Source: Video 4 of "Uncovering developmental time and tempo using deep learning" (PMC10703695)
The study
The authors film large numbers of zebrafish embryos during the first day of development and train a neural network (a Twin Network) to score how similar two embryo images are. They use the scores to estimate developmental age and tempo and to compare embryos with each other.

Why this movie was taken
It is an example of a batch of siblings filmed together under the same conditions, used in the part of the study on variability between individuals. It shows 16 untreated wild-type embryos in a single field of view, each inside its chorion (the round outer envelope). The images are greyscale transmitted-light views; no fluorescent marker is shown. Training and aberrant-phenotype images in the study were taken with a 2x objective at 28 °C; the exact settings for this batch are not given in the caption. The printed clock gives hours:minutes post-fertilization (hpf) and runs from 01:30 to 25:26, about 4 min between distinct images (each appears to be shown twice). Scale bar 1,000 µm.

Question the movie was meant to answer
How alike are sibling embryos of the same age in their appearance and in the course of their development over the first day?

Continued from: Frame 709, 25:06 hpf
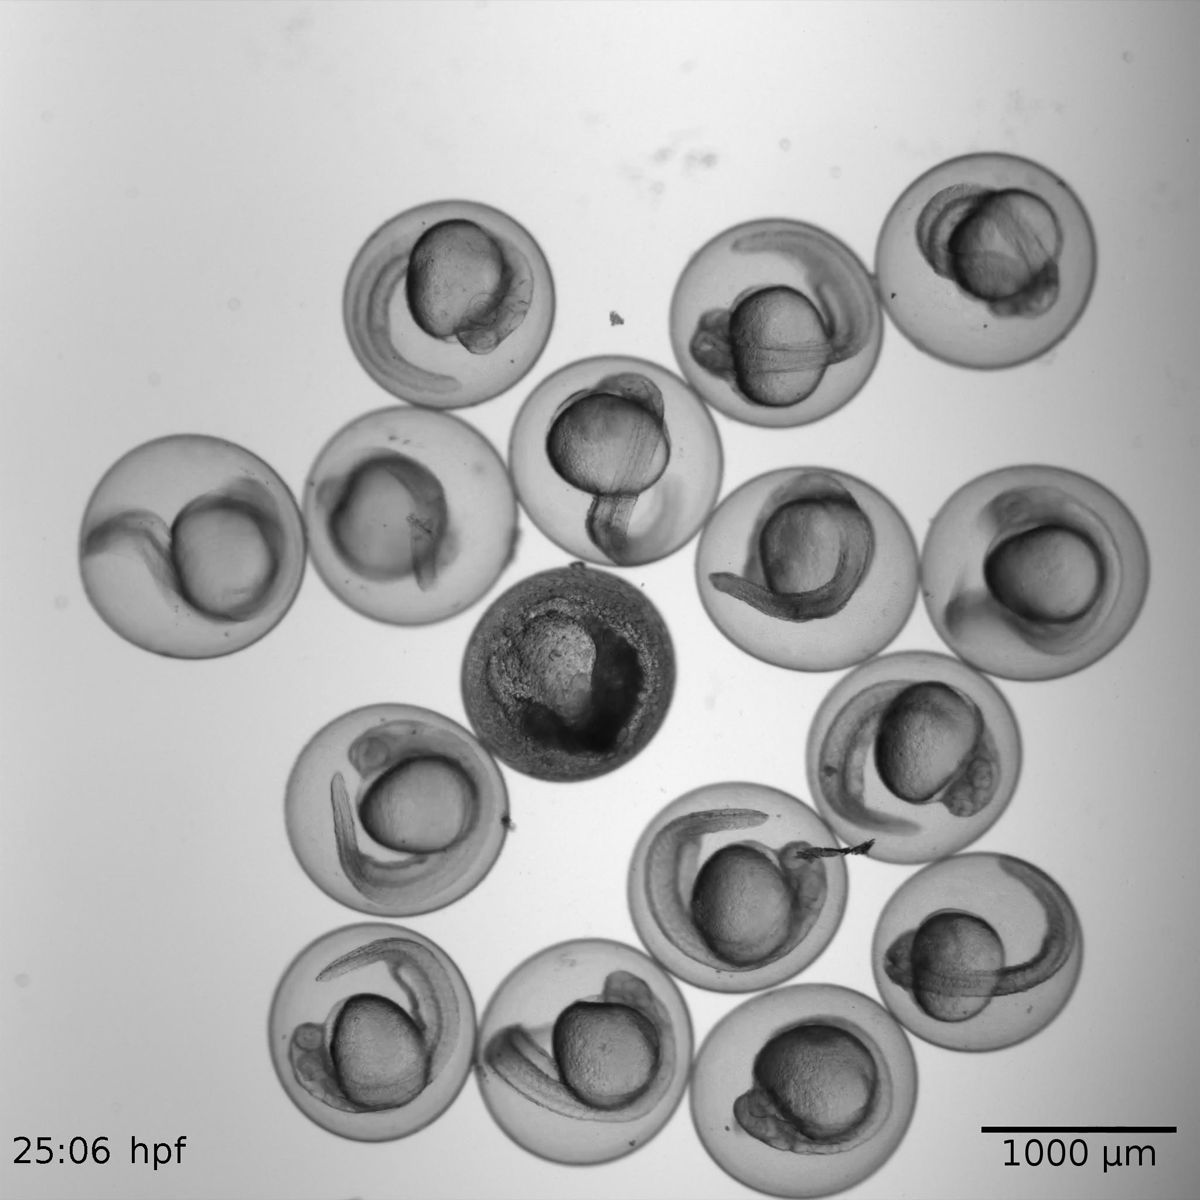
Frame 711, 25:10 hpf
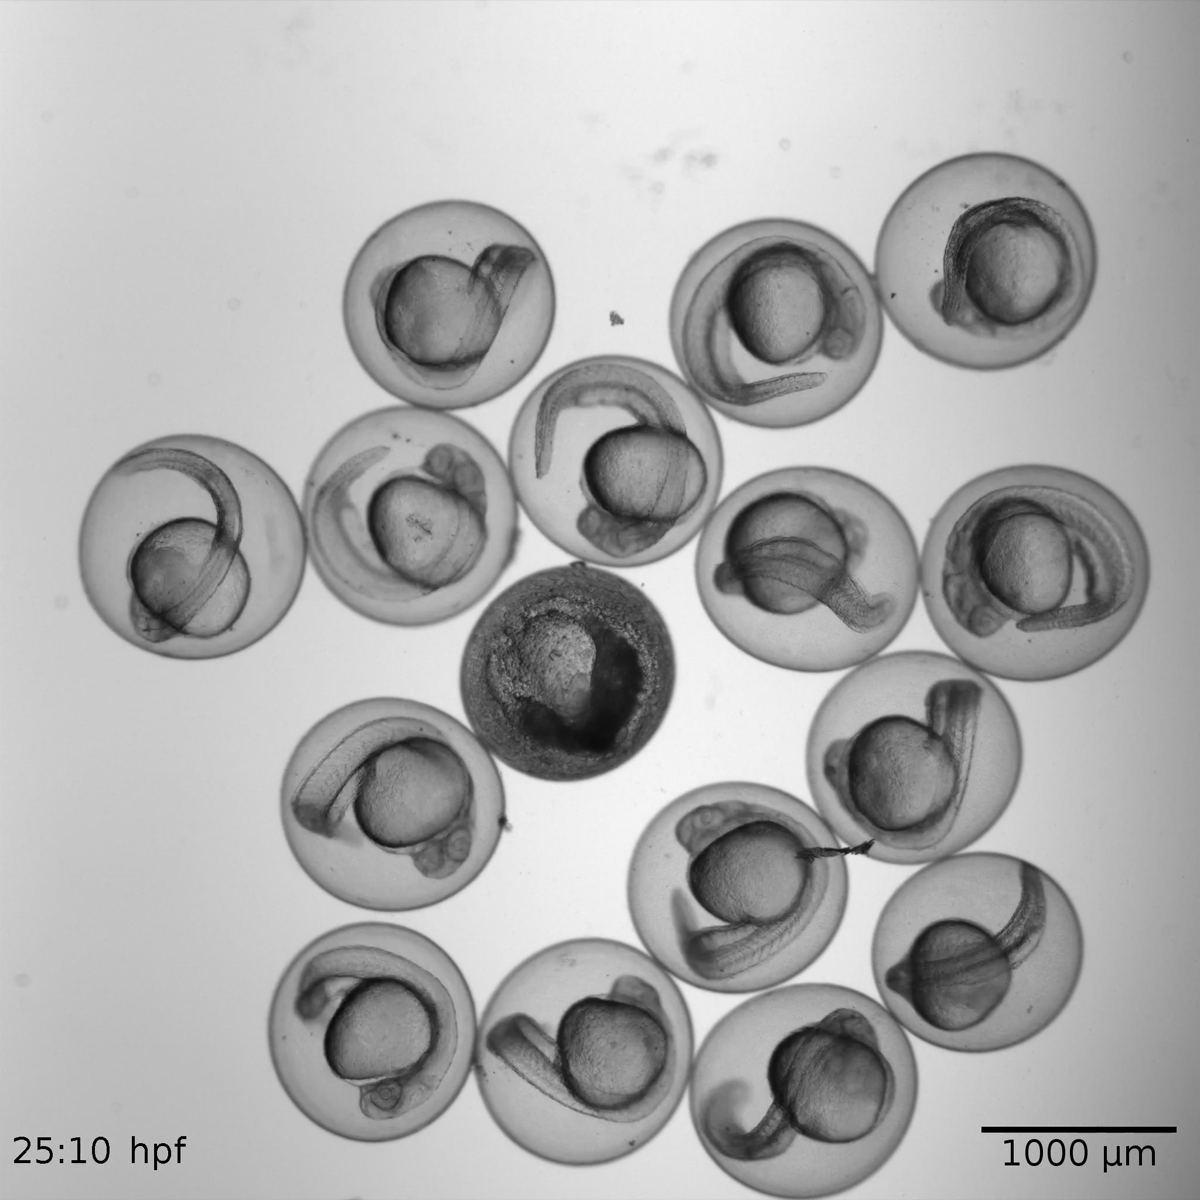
Most survivors reorient again, as spinal motor circuits keep driving trunk muscle in bouts. The embryo just above the dead one turns end over end: its head moves to the opposite side of the yolk, and its tail arches around the other way. The embryo left of and below the dead one makes a similar turn. Its chorion and attached debris shift by about 30 µm again, within the rocking it showed before coiling began, so the turn is read from the body inside and not from the envelope.

The response is not uniform. The second embryo from the left along the bottom ends in almost the same pose, and the lower-right one changes modestly. That weakens the idea of a single disturbance and favours independent bouts, although an embryo could turn and return unseen within four minutes. The curved tails may reflect contraction, or simply confinement by the chorion.

New views expose eyes with lenses and a still translucent retina, without obvious melanin. Stage looks shared; posture is what differs.

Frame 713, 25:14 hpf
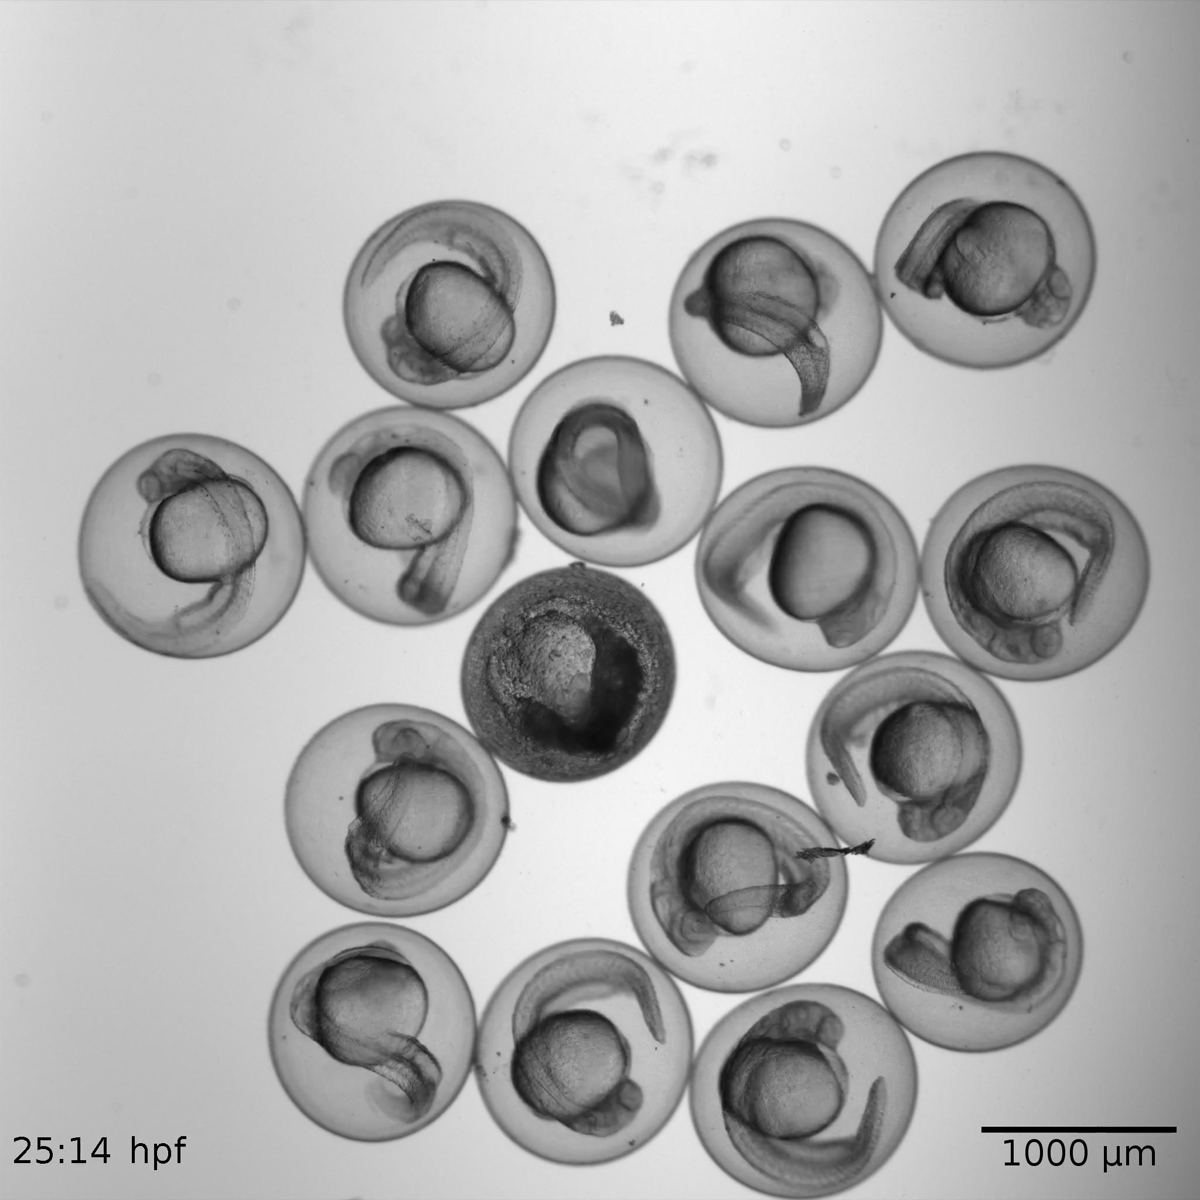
The survivors keep coiling, and which of them end up most displaced differs from the last interval. The second embryo from the left along the bottom, almost unchanged then, now swings its tail up in a long arch and moves its head to the other side of the yolk; the lower-right one also turns strongly. The rightmost embryo of the middle row, by contrast, keeps its body curve and is only rotated, by about 55 degrees. This mixing supports independent bouts in each spinal cord, although an unseen turn and partial return remains possible.

The embryo below and right of the dead one folds its tail across the yolk, either through one-sided muscle contraction or because the lengthened body must bend inside its chorion. The embryo just above the dead one shows a blurred arch of trunk, probably tipped out of focus, though movement during exposure could contribute.

Where tails lie in profile, they are similarly long and tapered, so the siblings still appear matched in stage.

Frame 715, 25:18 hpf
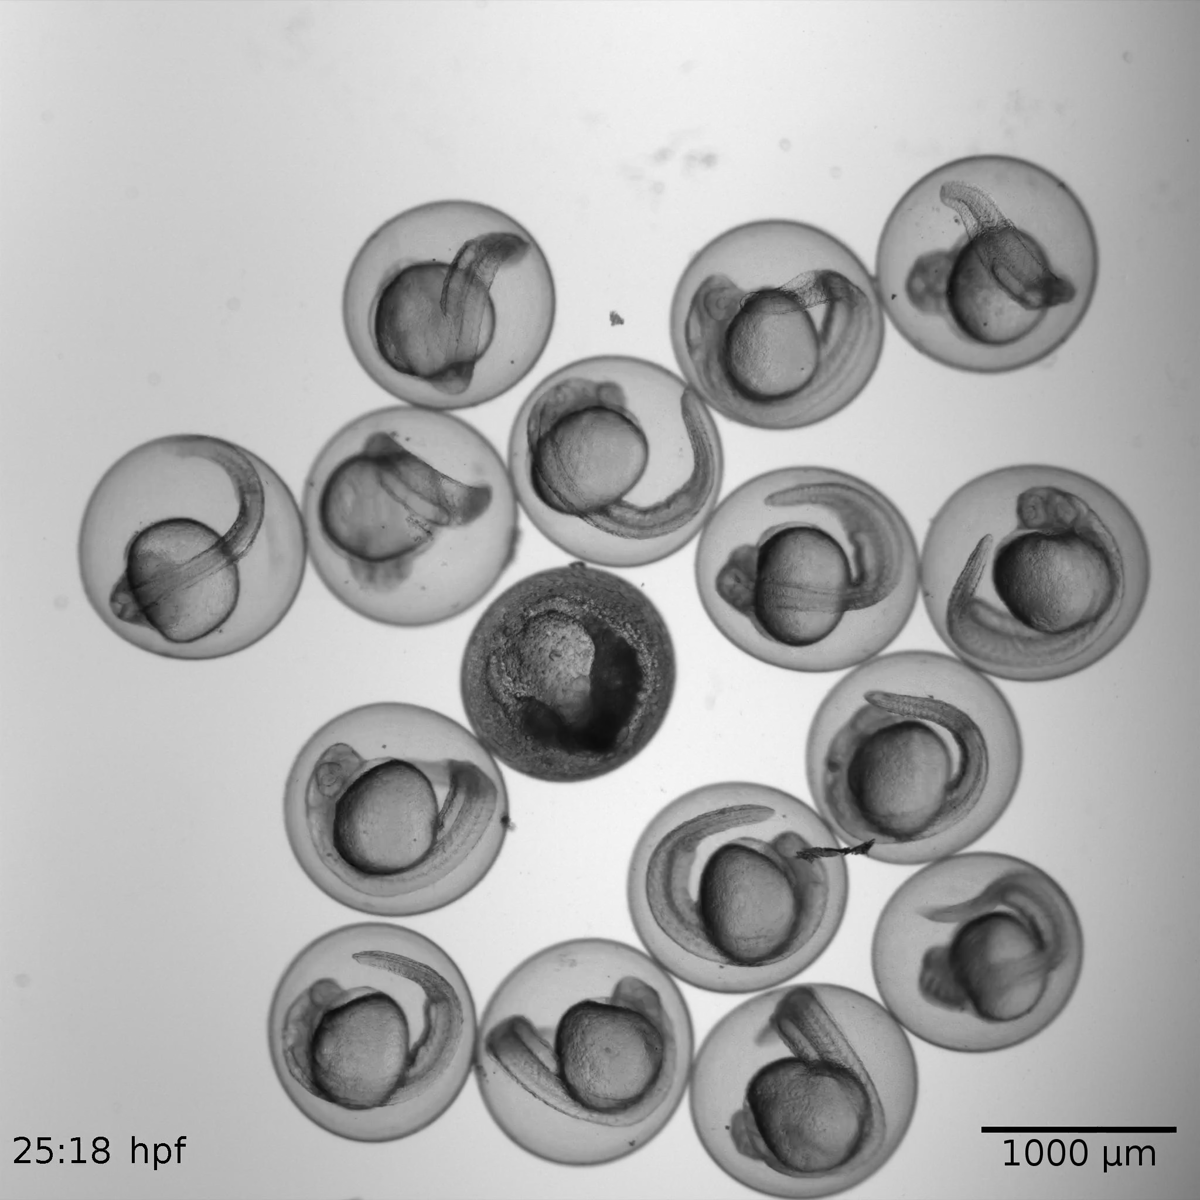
All fifteen survivors turn again as spinal motor bouts continue to drive their trunk muscle. The rightmost embryo of the middle row, which only rotated with its curve kept last time, now swaps head and tail to opposite sides of its yolk. The second from the left along the bottom swings back from its arch to almost exactly the pose it held at 25:06 and 25:10. In other work a coil is followed by return to a resting position (PMC8492062), so an embryo that looks unmoved may have turned and come back.

The embryo below and right of the dead one opens its tail from a fold across the yolk into a long arch on the other side, so that fold was a reversible posture. The one just above the dead embryo shows a sharp tail in profile, supporting tilt out of focus as the main reason for its earlier blur.

In the embryo up and left of the dead one, a speckled patch stays fixed while the body turns past it, so the patch is on the chorion or the dish below, and not on the embryo. The upper-right embryo's chorion jumps by nearly 20 µm, probably kicked from within.

The profiled tails are similarly tapered, so stage still looks shared.

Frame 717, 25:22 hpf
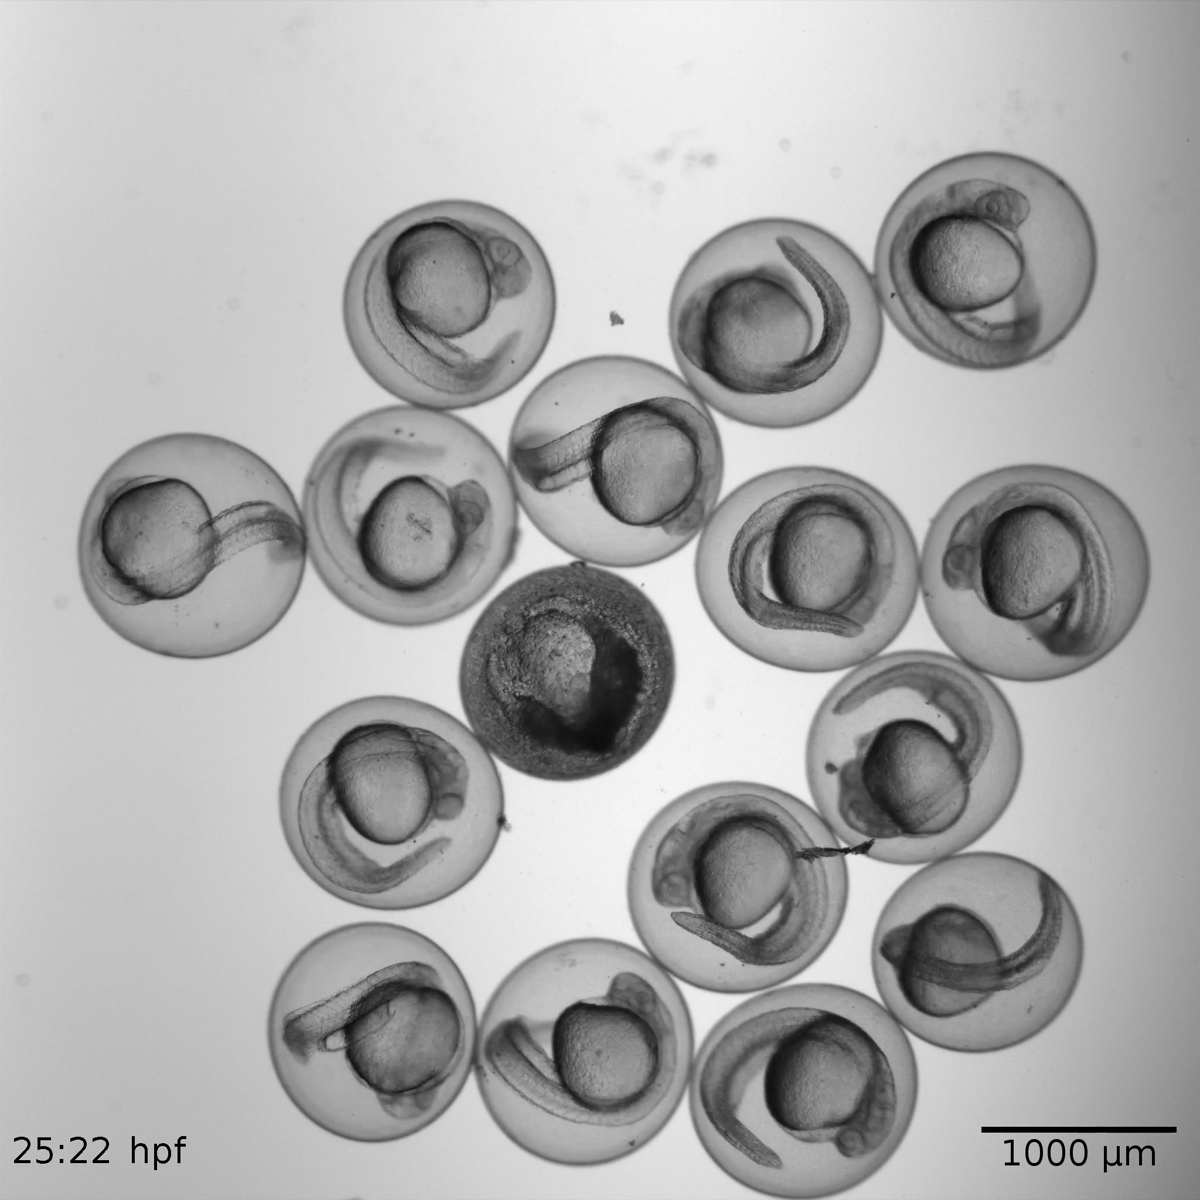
Spinal motor bouts again reorient fourteen of the fifteen survivors. The exception, second from the left along the bottom, keeps almost the same pose, the one it also held at 25:06 and 25:10 and came back to at 25:18 after a strong turn. That repeat suggests a favoured resting posture, set by its body curve and the chorion, to which it may again have returned unseen; it could also simply be between bouts.

In the embryo up and left of the dead one, the head crosses the yolk and the tail arches the other way, yet the speckled patch stays put, now overlying the yolk, so the body again turns past a fixed mark. The embryo left of and below the dead one also swaps its head across the yolk; its chorion shifts too, but no further than in its earlier rocking. The upper-right embryo's chorion gives a better sign that force reaches the envelope: it moves back by nearly 20 µm from its jump at 25:18, having hardly moved before coiling.

The upper-middle embryo's tail opens from a fold against the chorion into a free arch, another reversible posture. Eyes with lenses remain translucent, and stage still looks shared.

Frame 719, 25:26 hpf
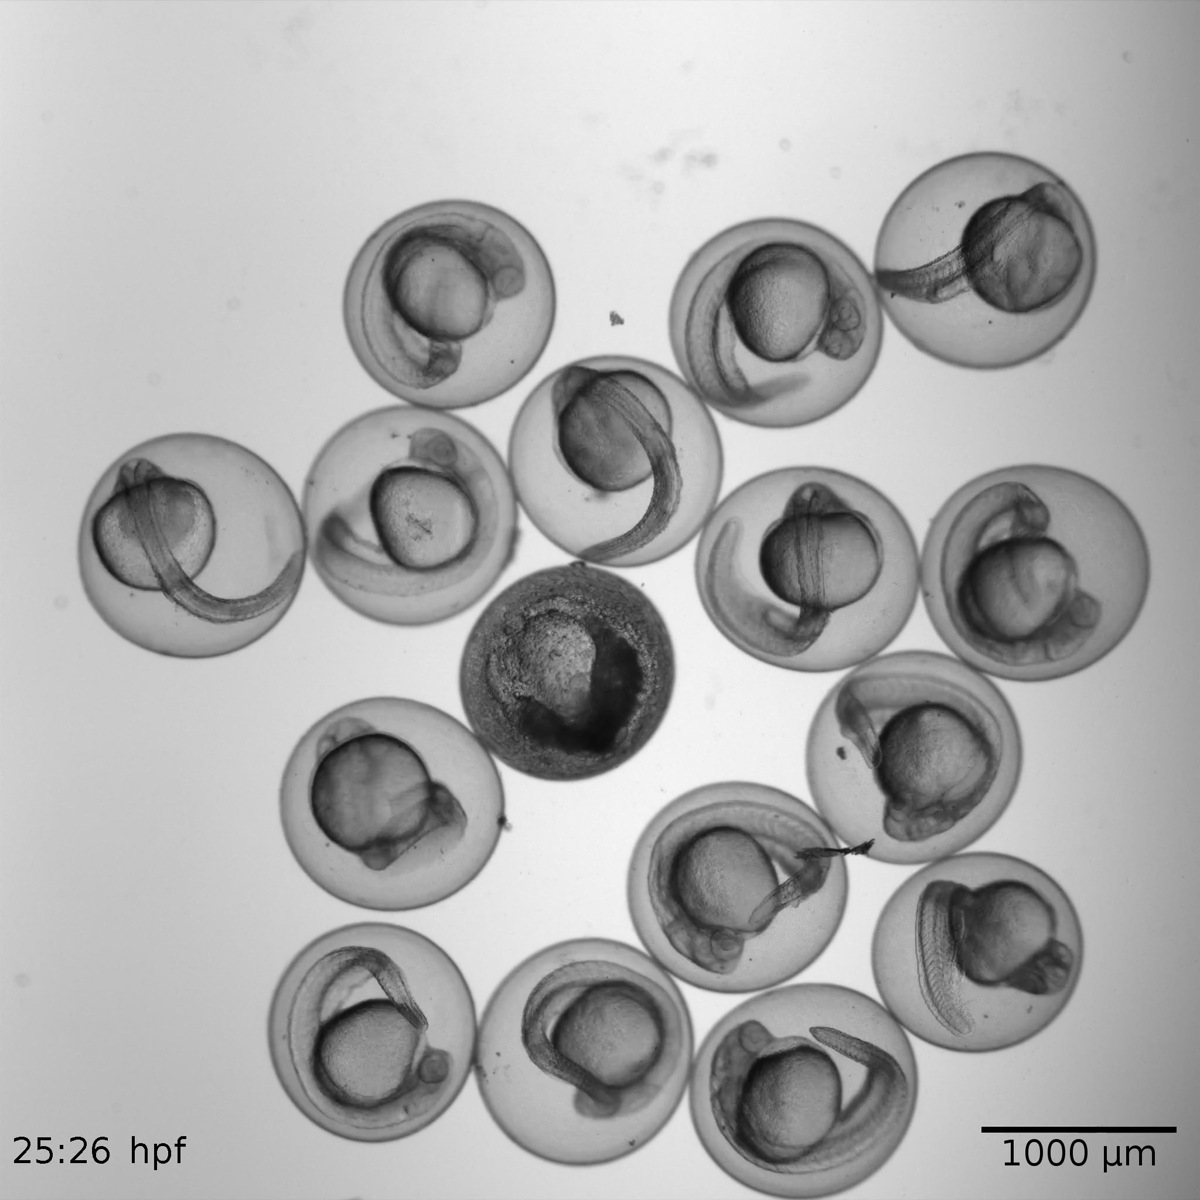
The spinal motor bouts continue to the end, and all fifteen survivors change pose, including the second from the left along the bottom, whose head swings across its yolk. Only the tail of the upper-left embryo moves much, folding beneath a head that stays nearly in place.

The body also rolls about its long axis: the leftmost embryo and the two nearest above and to the right of the dead one now present the trunk running across the yolk face, where it had lain around the rim. Contraction within a round, fluid-filled chorion probably tips the whole body in three dimensions. The patch on the embryo up and left of the dead one stays fixed again, as expected if it sits on the chorion.

Paired eyes with lenses show translucent retinas in the upper-middle embryo, so melanin remains undetectable. The survivors finish the first day with the same body form; failed early development sets one sibling apart, while posture accounts for most of the remaining visible variation.

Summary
Maternal stores drive cleavage from 01:30, dividing a cap of large blastomeres into thousands of small cells by about 04:00. Fifteen embryos then spread these cells over the yolk, covering it by about 08:50-09:20. In zebrafish generally, the yolk syncytial layer helps pull this sheet while convergence and extension build the axis. Head and tail swellings appear near 10:00, as most siblings turn abruptly and show their axis in profile. Somites are legible from about 12:38, the yolk extension from about 17:26, and a longer, freer tail by 22:26. Pose changes become sustained between 19:34 and 20:38, pointing to spinal circuits driving trunk muscle, and after 21:00 most embryos reorient in nearly every four-minute step.

The central embryo begins with a flat, spread blastomere rim, sheds cells and leaves yolk uncovered. At 10:14-10:26 it pinches, its yolk cell bursts and its contents turn opaque. Its margin probably constricted around unenclosed yolk, although a tear could have come first. The neighbours, each in its own chorion, continue to develop without visible harm.

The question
The movie answers this partly. Fifteen of sixteen siblings pass through the same forms in the same order, with most landmarks shared to within roughly half an hour to an hour as judged by eye: cleavage caps at 01:30, axial swellings at 10:26 and tailed bodies at 22:26. The start of sustained movement spreads over about an hour. Early gaps do not visibly widen. After coiling begins, siblings look less alike mainly through posture, as 25:10 and 25:26 show. One embryo fails outright. Varied orientation prevents somite counts, so small tempo differences stay unresolved, and one batch cannot show how variable siblings usually are. The similarity scores themselves are not shown.

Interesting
The embryo that bursts at about 10:18 is already abnormal at 01:30. Poor egg quality, weak adhesion or failed cytokinesis could set up the later epiboly failure. I am confident of the sequence, not the cause. Scoring early rims across many clutches would test prediction; membrane and actin reporters, with yolk calcium imaging, could separate early constriction from a primary tear.

Survivors turn repeatedly inside their chorions, sometimes while a neighbour ends nearly unchanged. One sibling leaves a pose and returns to it between 25:10 and 25:18, so stillness between images need not mean rest. Independent spinal bouts are likely; stirring of the chorion fluid, perhaps aiding oxygen supply, is a guess. One chorion rocked from about 13:58, before any visible muscle movement, so envelope shifts alone do not show coiling force. Video at tens of frames per second, with muscle block and oxygen measurements, would test both.

The retinas still look translucent at 25:26, although melanin usually starts near 24 h. In the same study's temperature movie, embryos at 28.5 and 31.5 °C also show no obvious eye pigment at 24:21, so pigment too faint for this imaging is more likely than slow, cool development. Imaging longer at higher magnification would decide.

